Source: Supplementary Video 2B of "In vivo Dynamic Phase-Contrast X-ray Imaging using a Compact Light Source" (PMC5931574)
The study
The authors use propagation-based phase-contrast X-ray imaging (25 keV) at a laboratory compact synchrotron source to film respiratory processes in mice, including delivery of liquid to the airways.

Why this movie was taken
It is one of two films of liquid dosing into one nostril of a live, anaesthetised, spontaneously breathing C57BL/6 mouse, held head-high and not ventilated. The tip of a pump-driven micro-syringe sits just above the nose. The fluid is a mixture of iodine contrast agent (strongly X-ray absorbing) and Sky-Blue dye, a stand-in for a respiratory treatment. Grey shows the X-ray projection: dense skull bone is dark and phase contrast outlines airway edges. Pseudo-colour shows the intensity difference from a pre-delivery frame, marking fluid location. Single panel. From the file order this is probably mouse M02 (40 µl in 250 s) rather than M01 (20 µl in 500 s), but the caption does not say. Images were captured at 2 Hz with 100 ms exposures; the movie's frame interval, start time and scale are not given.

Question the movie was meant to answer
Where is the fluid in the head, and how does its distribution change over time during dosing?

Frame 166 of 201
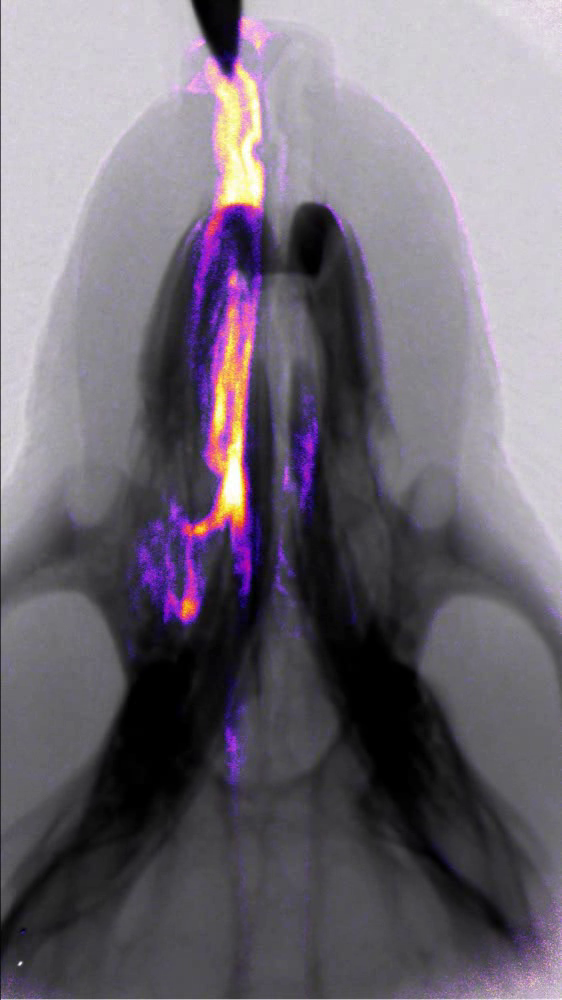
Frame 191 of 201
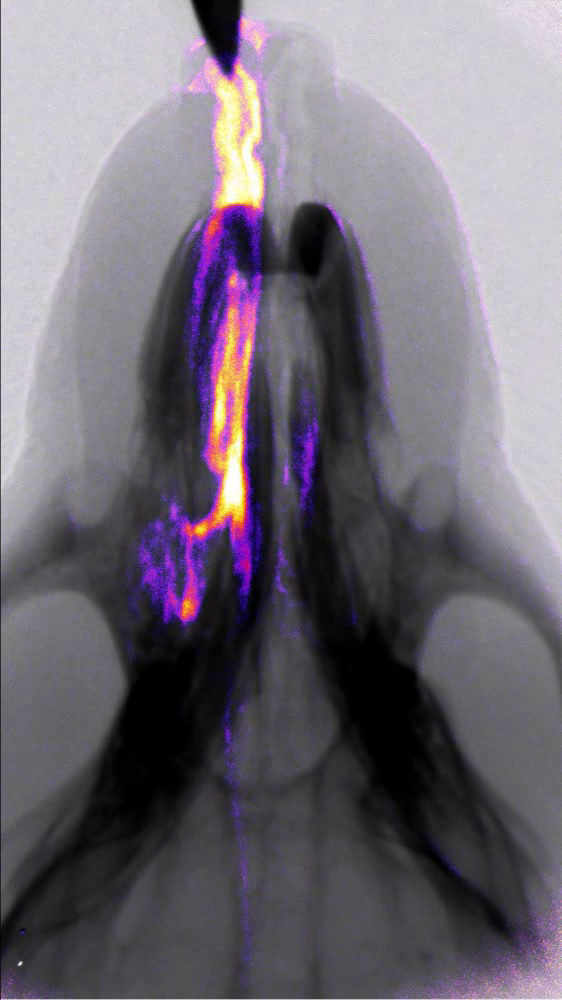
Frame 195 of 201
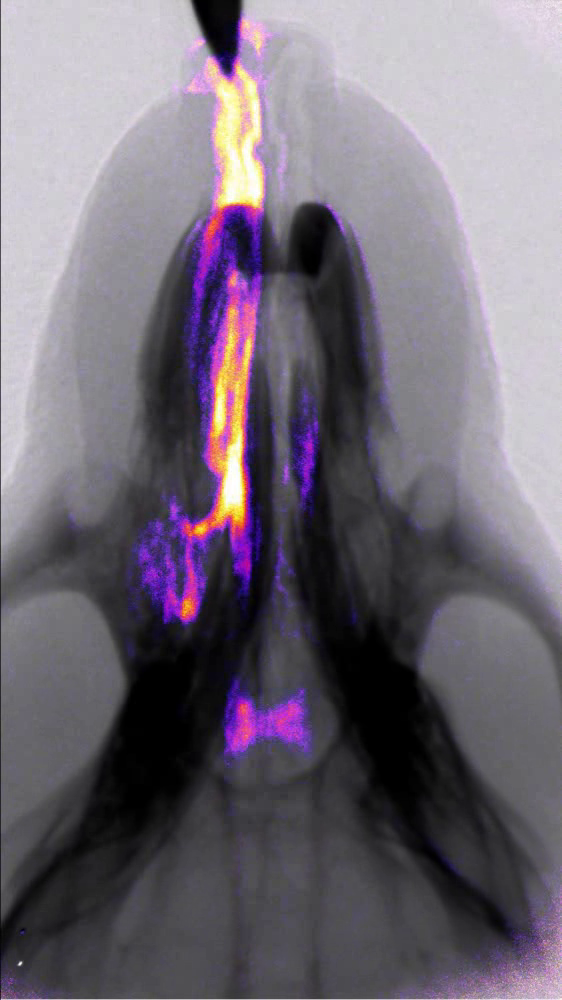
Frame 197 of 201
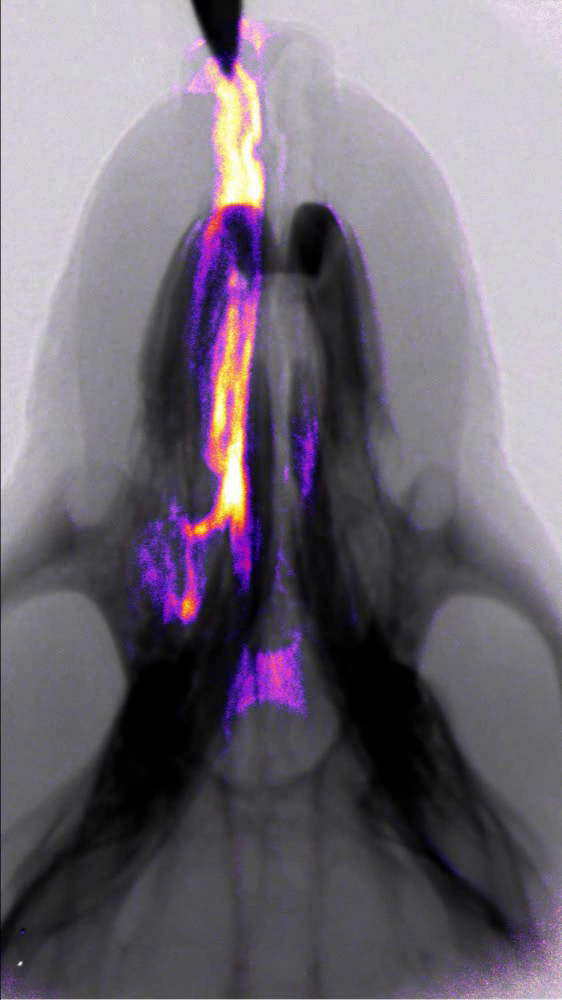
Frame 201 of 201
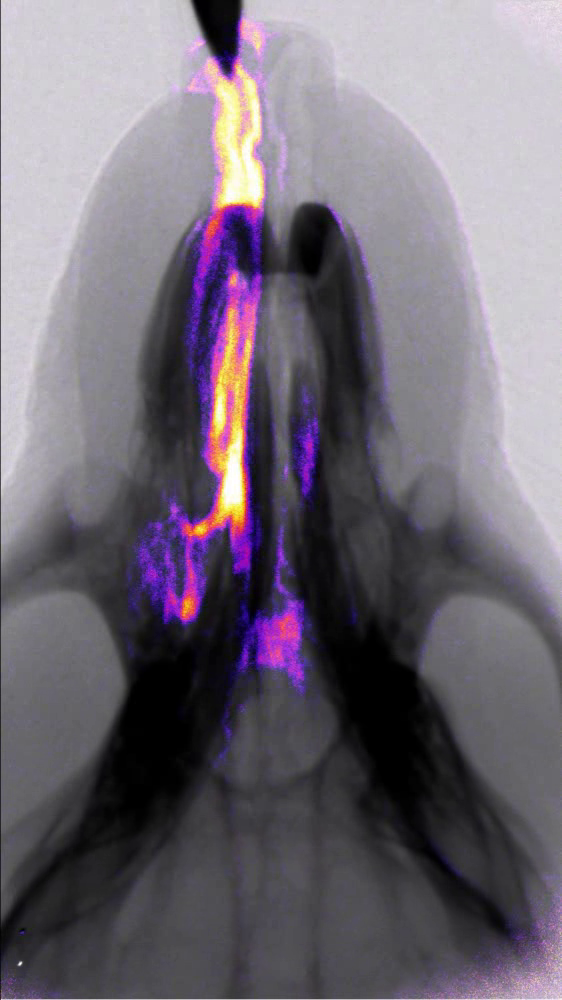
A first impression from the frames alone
A liquid plug persists and creeps noseward for nine frames, raising the question of reduced airflow or incomplete closure. Frames show a band spanning both nasopharyngeal walls that moves forward at 193-196, creeps to 200 and advances again at 201. It keeps concave faces and becomes narrower and stronger. Earlier bands left their position or disappeared within about one or two frames. Mice breathe almost entirely through the nose, so a complete plug lasting this long would be expected to oscillate strongly or rupture with normal breathing. Inference: airflow may have been weak (apnoea or obstructed effort), closure may be incomplete with air passing at another depth, or sampling may have aliased an oscillation into a creep. It could be a direct view of dosing-induced upper-airway obstruction.

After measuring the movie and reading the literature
A liquid plug lingers behind a mouse's nose
In one mouse being dosed through a nostril, the last nine frames of the X-ray film (about 4 seconds) show a band of liquid bridging the passage behind the nose and creeping noseward without turning back, which could mean that little or no breath was passing, but neither airflow nor the depth of the blockage was measured.

What is missing comes first. No breathing trace, lateral view or calibrated depth exists for this film, so neither a seal nor a pause in breathing can be shown. What follows is one event in one of two mice.

The observation itself holds. In nine of the nine last frames of Video 2B, a band of contrast fluid reaches both walls of the nasopharynx in projection. Its eight sampled steps are all noseward: 111, 76, 33, 12, 9, 7, 6 and 17 pixels. It lengthens from 36 to about 66 pixels, mostly by frame 198, and narrows from 84 to 59 pixels between frames 195 and 200. Signal rises as it passes liquid on the left wall, but the centre does not brighten after frame 195. Seven earlier runs of such bands lasted one or two frames, three at the loosest setting, while the last run was unbroken at all twelve settings. It lasts about 4 s at 2 Hz and is cut off by the end of the file.

Why might it linger? If the band sealed the passage, its own motion is the flow: about 1 microlitre per second at first, later about 0.1, with the scale taken from Fig. 3 (inference). A paper on mouse nasal delivery models a breath as 100 microlitres per nasal side, and anaesthetised mice take 90-150 breaths a minute. Normal breathing would have expelled a seal. I therefore favour absent or very small nasal airflow, at about 50%.

Several measurements speak against certainty. Earlier bands that came and went were often just as sharp and in places just as filled across the middle, so neither sharpness nor fill proves a seal. In the second mouse, liquid lingered about 73 s on one half of the lumen, and a wall-to-wall band appeared in only 2 of 450 kept frames. Tissue motion in the last frames was ordinary, but frames had been registered beforehand, and I had no known pause to test the measure on. An air gap in front of or behind the liquid remains almost as likely, about 38%. A reflex from fluid at the larynx is possible but untested.

The paper says the fast dose pooled in the sinus and moved down the pharynx; its Fig. 3 stops at 14 s. Fig. 5 shows only the set-up. The nearest paper I opened notes that 20 microlitres floods the mouse nose and that asphyxiation rates are unknown. What is left as new is a timed view of one lingering band. Reference 34 of the source could not be found, so priority is not claimed.

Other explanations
1. Incomplete closure, air passing in front of or behind the liquid: about 38%. For: single AP view; in M01 liquid stays about 73 s on one side only, showing that liquid can linger beside a likely open path; earlier wall-to-wall bands have equally filled profiles in places (centre/flank 1.14, 1.11, 1.07 in 143, 147, 157). Against: concave faces at both ends; centre/flank 1.19-1.35 in 196-201, but a bone shadow near x 252 confounds this ratio. Not excluded.

2. Obstructed effort, plug held by gas trapped in a blocked nose: about 7%. For: left passage full, some liquid on right. Against: right passage looks largely open; 0 of 8 sampled steps throatward.

3. Strobe aliasing of breathing at 2 Hz: about 4%. For: 2 Hz lies within the 1.5-2.5 Hz breathing range, and sharp edges do not exclude it (earlier fast bands are also sharp). Against: if sealed, a normal breath is hundreds of times the plug volume and would expel it. Small oscillations are not excluded.

4. Capillary drift into a narrower channel: a possible contributor, not a rival for low airflow. For: width falls 84 to 59 px. Against: the two largest steps (193-195) come before the narrowing.

5. Duplicate frames, registration or display artefact: under 1%. Shape and position change each frame; head shifts are of order 0.1 px.

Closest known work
Nearest opened: PMC8785418. Same: mouse nasal dosing, obligate nose breathing, 20 ul floods the nasal cavity; it notes no data on asphyxiation by overly high volumes. Different: casts, isolated heads and delivery technique; the passages read show no live plug. Left as new: one timed, tracked view of a lingering band in a live, spontaneously breathing mouse.

PMC5931574 (source, opened): same movie; plug not reported.
PMC6927518 (opened): X-ray methods for live animals; breathing rate and nasal delivery; no such event in passages read.
PMC3286442 (opened): anaesthesia and breathing pattern affect intranasal delivery in mice; no plug imaging in passages read.
PMC9151774 (opened): tracheal, magnet-guided delivery; different site.
PMC4473071 (not opened, abstract): laryngeal chemoreflex gives apnoea and glottis closure; a possible cause, untested.
PMC10264072 (not opened, abstract): swallow and laryngeal reflexes in anaesthetised mice.
PMC7615153 (not opened, abstract): theory of plug formation in coated tubes.

The source's ref. 34 (Donnelley et al., synchrotron nasal dosing) is the likeliest earlier sighting; a title search did not return it, so priority is not established.

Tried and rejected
Edge sharpness as proof of slow flow: dropped. Earlier bands that moved over 100 px between frames or lasted one frame are often as sharp (78, 148, 157); only 100 and, less so, 83 are smeared.

Filled lateral profile as proof of a seal: dropped. 143, 147 and 157 are also centre-filled, 78, 113 and 148 less so (0.76, 0.83, 0.62), and bone shadow confounds the late frames.

My earlier statement of 150-300 px jumps 'within runs': corrected. 113-114 and 147-148 exceed about 100 px with the band partly out of view; 143-144 is smaller; 156-157 may be two different bands.

Tissue motion as a breathing readout: 12th-48th percentile, not decisive, frames registered, no positive control.

Flicker of liquid elsewhere: lower in the last eight steps in five regions (for example leftSinus 3.87 versus 4.07), but small and trending, and the sixth region contains the plug itself. Not used.

M01's about-73 s pool as a repeat: rejected, covers only the left half of the lumen. Splice as the cause of its abrupt loss: background change ordinary (1.66 versus median 1.60).

Volume from colour: not possible, uncalibrated. First registration and first M01 analysis failed for software reasons and were replaced.

